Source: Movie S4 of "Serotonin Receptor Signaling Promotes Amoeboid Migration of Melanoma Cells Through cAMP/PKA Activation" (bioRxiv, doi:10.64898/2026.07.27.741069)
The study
The authors use human melanoma cells, mainly the A375 line, to test whether serotonin receptors and their downstream signalling affect blebbing and migration in confined spaces, using drugs, RNAi and live biosensors.

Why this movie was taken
To follow activity of the kinase ROCK in a living cell before and after serotonin. One A375 cell, transiently transfected with the FRET biosensor Eevee-ROCK, is shown in a single panel. Cells in this experiment were serum-starved (about 2 h). Serotonin (10 µM) is added at 5 min (300 s); the label "Serotonin" is printed at lower right in the last frame and is absent from the first. The image is a pseudocoloured FRET/CFP ratio: warmer colours mean higher ROCK activity, cooler colours lower; background is black. 61 frames; the printed clock runs from 0 to 1800 s, so about 30 s per frame. No scale bar is visible.

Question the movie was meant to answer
Does the ROCK sensor signal differ before and after serotonin is added, and if so, when and where in the cell?

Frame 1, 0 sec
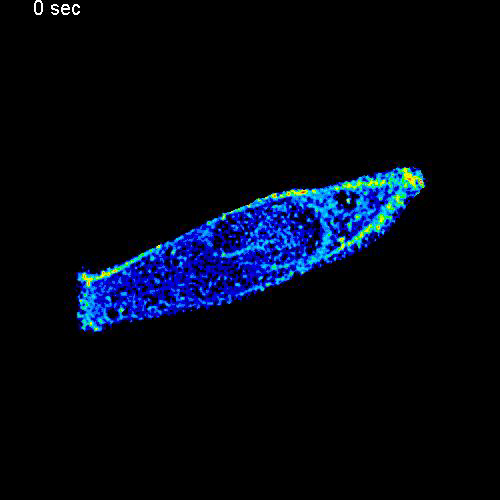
ROCK is the RhoA-activated kinase that sets how hard this melanoma cell's cortex contracts. It phosphorylates myosin light chain and inhibits the phosphatase that would reverse this, so myosin II pulls on cortical actin. In many cells, strong ROCK activity drives rounding, tail retraction and blebbing. Eevee-ROCK carries a consensus ROCK substrate, and its phosphorylation raises FRET, so the ratio mainly reports ROCK against opposing phosphatases. A two-colour sensor with such a consensus substrate, very probably this one, also responded to PKA (PMC11548655). That matters here: Gq- or G12/13-coupled serotonin receptors can activate RhoA, whereas Gs-coupled receptors raise cAMP and PKA, which often restrain RhoA yet might phosphorylate the sensor directly.

Before serotonin, the serum-starved cell has low, patchy ROCK signal through most of its body, as expected with little serum lysophospholipid to stimulate RhoA. The signal is higher along parts of the cell margin, at the corners of the broad, blunt end, and most strongly toward the tapered end. This fits ROCK activity at the cortex and at adhesive, tension-bearing ends, although ratios at thin edges are noisy and may exaggerate it. An oval outlined by low-ratio crescents at its two ends is probably the nucleus; its core is no lower than the cytoplasm on the blunt-end side. The cell is elongated, evidently spread, and shows no obvious blebs, so its basal contractility is probably moderate. One frame cannot show which end leads.

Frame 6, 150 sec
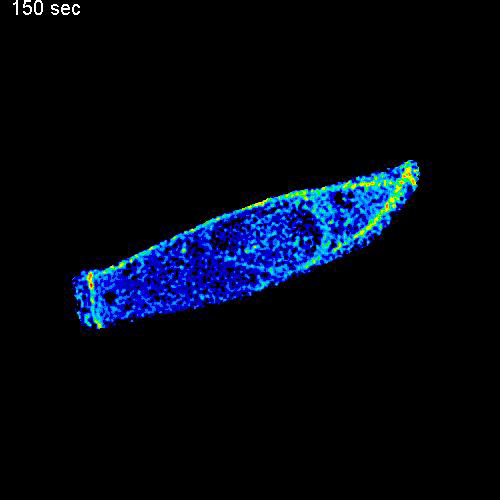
Serotonin is still absent, so this is baseline: the cell keeps ROCK signalling low through its body while rearranging it locally at the blunt end. The diffuse, raised signal there sharpens by about 60 s into a narrow transverse band that persists to 150 s and is strongest at one corner. Beyond it the cell has pushed out a short, low-signal fringe, probably a thin lamellipodium, with the band marking its boundary with the thicker lamella. In other cells, actin and myosin II condense into contractile arcs at that boundary, which ROCK-driven myosin activity could support, but myosin is not imaged here.

The tapered end keeps its own high-signal band, also partly set back from the edge. Noise at the extreme margin therefore cannot explain all of the pattern, though imperfect channel alignment in a moving cell could still contribute. The cell stays elongated without obvious blebs, so later serotonin effects must exceed this spontaneous remodelling.

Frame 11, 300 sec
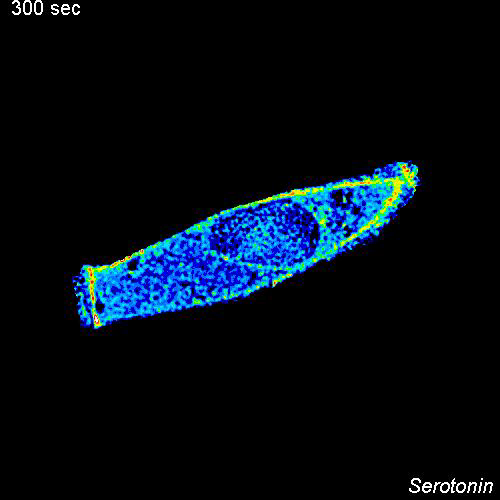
The cell's sensor signal steps up through most of its cytoplasm in the frame where serotonin is labelled. From 150 to 270 s the body stays low, then brightens between 270 and 300 s. The half between nucleus and blunt end rises about four times more than the cytoplasm toward the tapered end, the nuclear core rises less than the blunt half, and both margins strengthen. This far exceeds the baseline flicker and suggests a cell-wide shift toward sensor phosphorylation. A Gq- or G12/13-coupled receptor activating RhoA could do this within tens of seconds. PKA is a rival source, because serotonin also raises a PKA sensor in A375 cells in the companion movie, and a ROCK sensor of this kind has shown cross-reaction with PKA (PMC11548655). In that companion movie the signal rises about 150 s before the printed label, so the label may not mark the exact moment of addition. With a single raised frame, a focus or mixing disturbance also remains possible.

Not all the change belongs to serotonin: the transverse band at the blunt end had already strengthened and extended across the cell by 240 s, consistent with a contractile boundary maturing on its own. The cell has neither rounded nor visibly blebbed, so any mechanical response has yet to appear.

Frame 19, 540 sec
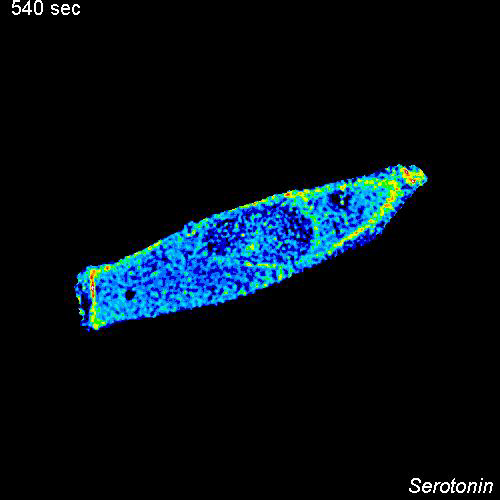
The cell keeps its raised ROCK-sensor signal for four minutes after serotonin. The cytoplasm near the tapered end, which lagged at 300 s, catches up by 330–360 s; the blunt half peaks near 480 s and slips slightly by 540 s. A disturbance confined to the moment of addition is therefore less likely, and a sustained shift toward sensor phosphorylation more so, though one cell without a vehicle control cannot exclude drift. The nuclear core also rises but stays below the cytoplasm on the tapered side.

The edge responds differently. At 330–360 s the whole margin weakens while a low-signal halo widens around the cell, most at the blunt end, where the fringe area nearly doubles before shrinking back by about 540 s. This may be a brief burst of thin protrusion, but a small focus shift after addition could also do it. Most margins then recover. The transverse band strengthens beyond its pre-serotonin level, most toward the nuclear-side corner and peaking near 450 s, which fits added contractile signalling at an existing arc. By 510 s the tapered end has remodelled: its low-signal fringe draws in on one side, leaving a narrow, high-signal tip that extends slightly outward. ROCK-driven contraction could pull in the fringe while an adhesion holds the tip, but ordinary edge turnover could do the same. The cell remains spread, without clear blebs.

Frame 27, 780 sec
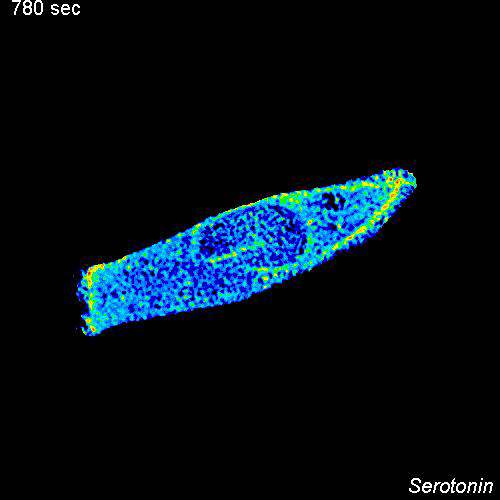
The cell's ROCK response has levelled off rather than continuing to climb: cytoplasmic signal stays raised and nearly level through 780 s, just below its earlier peak. Continued serotonin input may now be balanced by phosphatases or receptor desensitization, but slow ratio drift is possible.

At the tapered end, the tip draws back slightly, mostly by 660 s, and its separate high-signal patch merges with the band behind it, leaving a continuous bright border that converges on the tip. Contraction with adhesion release could explain this, as could ordinary edge turnover. The margin beside the nucleus is stronger from about 570 to 720 s. At 720 s, next to the tapered-facing end of the nucleus, it pushes out a small bulge with intense signal at its base, gone by 750 s. A small bleb lasting less than a minute would look like this, but so would a ruffle, and it does not recur in this interval.

At the blunt end, the transverse band loses strength along most of its length after 720 s, giving up its earlier reinforcement even though the cytoplasm stays raised, and the fringe beyond becomes interrupted without advancing. Band and cytoplasm are therefore controlled at least partly separately. A thin high-signal line also crosses the nuclear region, perhaps a fibre or fold. The cell remains elongated and spread.

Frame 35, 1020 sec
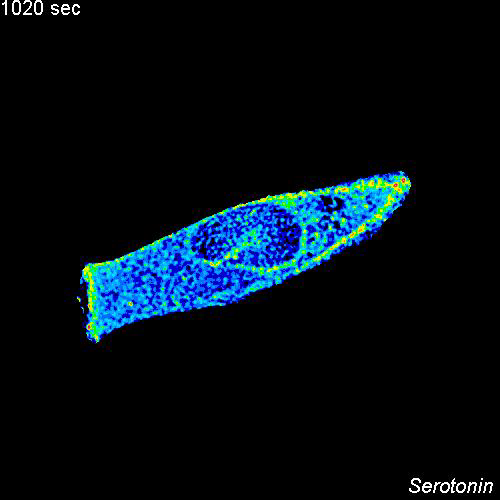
The cell holds its ROCK response on a plateau while its blunt end broadens. The cytoplasm changes little, so serotonin's effect has not returned to baseline. The transverse edge widens by about a tenth between 780 and 1020 s, mostly because the corner away from the nucleus moves outward; it is now more than a quarter wider than before serotonin. Stronger contraction alone would be expected to narrow this end, so lateral protrusion is probably outpacing it there.

The weakened stretch of the transverse band fills in by 870 s, joining the corners again, while the fringe beyond is reduced to fragments. Contraction at the band could withdraw a thin lamellipodium, but the fringe may simply have become too thin to pass the ratio mask. The margin beside the nucleus flickers without a trend. At the tapered end, small high-signal spots gather at the tip as it draws back slightly, perhaps where adhesions bear tension, and the nucleus shifts gradually toward the blunt end.

A raised-signal rim around the nucleus becomes more complete by 990–1020 s, and the line crossing the nucleus now meets it, favouring a nuclear fold over a fibre. Perinuclear actomyosin is possible, but thickness or channel misalignment could also produce such a rim. The cell still shows no clear rounding.

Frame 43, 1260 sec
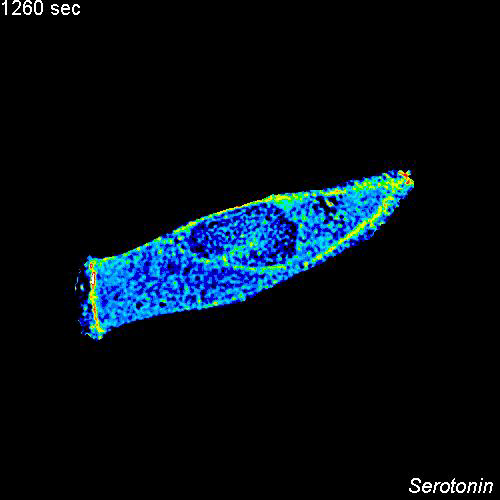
The cell reinforces the band at its blunt end while the cytoplasm stays almost level, easing only very slightly. The transverse band becomes stronger from about 1110 s, with the highest signal near one corner, and by 1230–1260 s it is a thin, nearly continuous line. RhoA–ROCK activity reinforcing an actomyosin arc could produce this, with tension then favouring further alignment, but the steep ratio step at a thick-to-thin boundary may exaggerate it. The blunt end reaches about a third more than its pre-serotonin width by 1140–1230 s, so the band strengthens across a wider edge rather than cinching it in.

The low-signal fringe beyond the band fills in again, reaching roughly where its fragments lay before. It had therefore probably thinned below the ratio mask rather than been withdrawn by contraction, and the lamellipodium can persist beside a stronger band.

The tapered end narrows to a pointed tip, and its already strong signal gathers at the extreme point rather than rising overall, perhaps at a loaded adhesion. The nucleus drifts slightly farther toward the blunt end, and its rim fades on the side facing the tapered end, so the rim was not a stable ring. The cell still shows no clear blebs or rounding.

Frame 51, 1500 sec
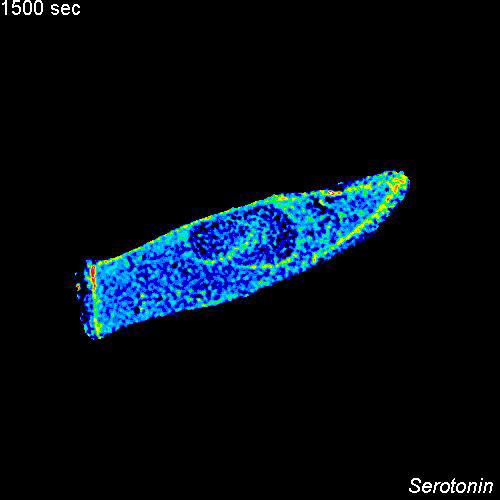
The cell keeps most of its raised ROCK signal 20 minutes after serotonin, with only a very slow easing, while its tapered end changes shape. The tip stays narrow through about 1350 s, then rounds between 1380 and 1500 s: its extreme point draws back slightly, the neighbouring flank fills out, and the intense spots mostly end up set back from a lower-signal rim. An adhesion letting go under tension, with slight protrusion beside it, could do this. The earlier idea of a loaded adhesion at the point remains untested without an adhesion marker. Just behind the tip, one margin dips inward slightly and holds a small high-signal focus, strongest around 1410–1440 s, possibly local cortical contraction.

At the blunt end, the transverse band stays strong along its length to about 1380 s, then weakens, most in its middle at 1470 s, while remaining highest near one corner. Reinforcement there is uneven and reversible, and the end stops widening. The margin beside the nucleus flares at 1440 s and fades by 1500 s, which is ordinary flicker. The cell still shows no clear blebs or rounding, so sustained sensor phosphorylation has not been enough to collapse its spread shape.

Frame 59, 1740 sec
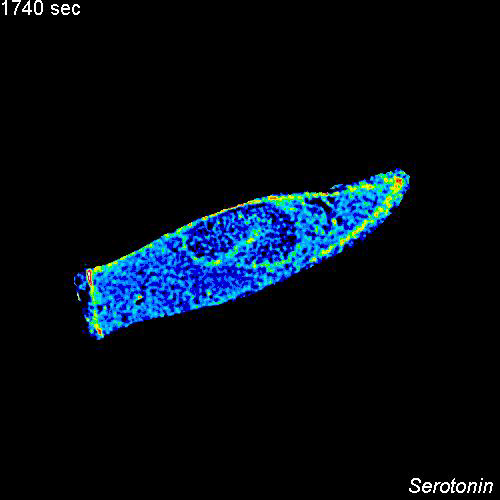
The cell's ROCK signal is still raised 24 minutes after serotonin but continues to ease slowly, most clearly between nucleus and blunt end, where it is now visibly below its early peak. Falling receptor or kinase activity could do this, as could ratio drift. The blunt end meanwhile tightens at its edge. The transverse band strengthens along its whole length through about 1590–1650 s, then weakens in the middle by 1710 s and stays strongest at its two corners. Over the same period, the corner on the nuclear side draws inward, the flank leading to the nucleus becomes slightly concave, and the end loses part of its earlier widening. A contractile arc pulling between two corner adhesions would bow a free edge this way, although neither myosin nor adhesions are imaged. The low-signal fringe persists outside the band, so the thin lamella has not collapsed.

The margin beside the nucleus strengthens again by 1740 s. Behind the tapered tip, the small marginal focus stays strong to about 1620 s and then weakens, and a curved, low-ratio gap lengthens beside it, perhaps a membrane fold or vacuole. The cell still shows no clear blebs or rounding.

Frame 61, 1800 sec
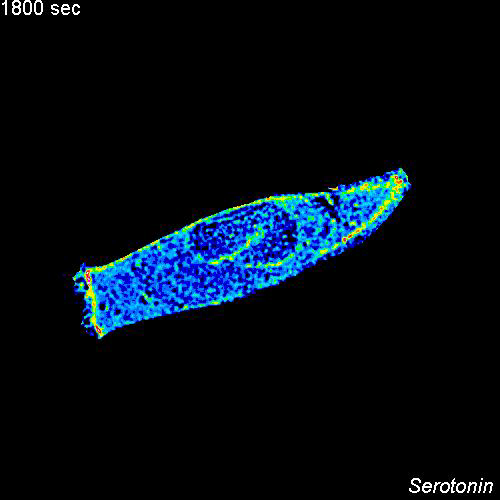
The cell ends the movie with its ROCK signal still well above the pre-serotonin level, 25 minutes after serotonin, but no longer at its peak. Between nucleus and blunt end, roughly three-fifths of the peak rise remains on the display scale. At the blunt end, the middle of the transverse band strengthens again by 1770 s and joins the two high-signal corners. Its weakening at 1710 s was therefore reversible, probably local fluctuation in ROCK or phosphatase activity. The corners draw in no further, and small irregular projections enlarge in the fringe beside the nuclear-side corner, so the thin edge remains active beside the probable contractile arc. The margin beside the nucleus weakens again, as in earlier flicker.

Over the whole movie, the clearest serotonin-associated change is the cytoplasmic rise beginning near addition, which fades only slowly; the high-signal ends were already present. This is compatible with receptor-driven RhoA–ROCK signalling. One cell without a vehicle, ROCK-inhibitor or PKA-inhibitor control cannot establish it, because serotonin also activates PKA in these cells and a ROCK sensor of this kind has cross-reacted with PKA (PMC11548655). The cell never rounds, perhaps because adhesion resists the added contractility.

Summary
ROCK, activated by RhoA, raises myosin II activity and tightens the actin cortex, while phosphatases oppose it. Eevee-ROCK reports that balance through its own phosphorylation, though PKA may also phosphorylate it. The serum-starved A375 cell began with low cytoplasmic signal and stronger signal at its margins and both ends. Before serotonin, from about 60 to 240 s, it built a high-signal transverse band at the blunt end behind a thin, low-signal fringe, probably a lamella–lamellipodium boundary.

Between 270 and 300 s, as serotonin was labelled, cytoplasmic signal stepped up, first and most in the blunt half. It peaked near 480 s, stayed nearly level to about 1250 s, and eased slowly, keeping roughly three-fifths of its peak rise in the blunt half at 1800 s. Receptor-driven RhoA–ROCK signalling could explain this, although neither receptor nor RhoA was measured. The band strengthened to about 450 s, lost that gain by 780 s, then fluctuated. The blunt end widened by about a third by 1140–1230 s before narrowing somewhat, and the tapered tip drew back modestly. One small bulge at 720 s lasted under a minute; otherwise the cell neither blebbed clearly nor rounded, so the added signal did not overcome its spread, probably adhesive, state.

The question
Partly answered. The ROCK sensor signal is higher after serotonin: the cytoplasm is low at 0–270 s, raised at 300 s, highest near 480 s, and still raised but lower at 1800 s. The rise is broad; the blunt half leads and the tapered half follows within 30–60 s. The nuclear core rises too, staying below the tapered-side cytoplasm. Margins and ends show the highest values, but these were present at 0 s, and the blunt-end band matured before addition; its extra gain afterwards was temporary. Onset coincides with the first labelled frame, but in the companion PKA movie the signal rises about 150 s before the same label, so labels may not time addition exactly. That movie also shows serotonin raising PKA activity in these cells, and a ROCK sensor of this kind has cross-reacted with PKA (PMC11548655), so part of the rise could be PKA. One cell, without vehicle, ROCK-inhibitor or PKA-inhibitor controls or a calibrated ratio scale, cannot establish causation.

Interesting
The nucleus shifts toward the blunt end by about a fifth of its length, mostly between about 480 and 1300 s, while the tapered tip retracts slightly and the blunt end widens but hardly advances. Rear contraction could be pushing cell contents forward, making the blunt end the front. The shift is fairly certain and slower before serotonin; its cause is a guess. Longer nuclear tracking with vehicle, serotonin and a ROCK inhibitor would test it.

The blunt-end band persists beside an active, low-signal fringe and fluctuates independently of the cytoplasm. It may be a contractile arc spatially separated from protrusion. I am moderately confident in this pattern, but less so in high ROCK activity there, because thickness or misalignment can distort ratios. Myosin and adhesion imaging plus a phospho-dead sensor would help.

A line across the nuclear region is faint at 0 s and clearer by 1020–1800 s. It may be a nuclear fold deepened by tension, or an overlying fibre; confidence is low. Confocal imaging of lamin and actin would distinguish them.

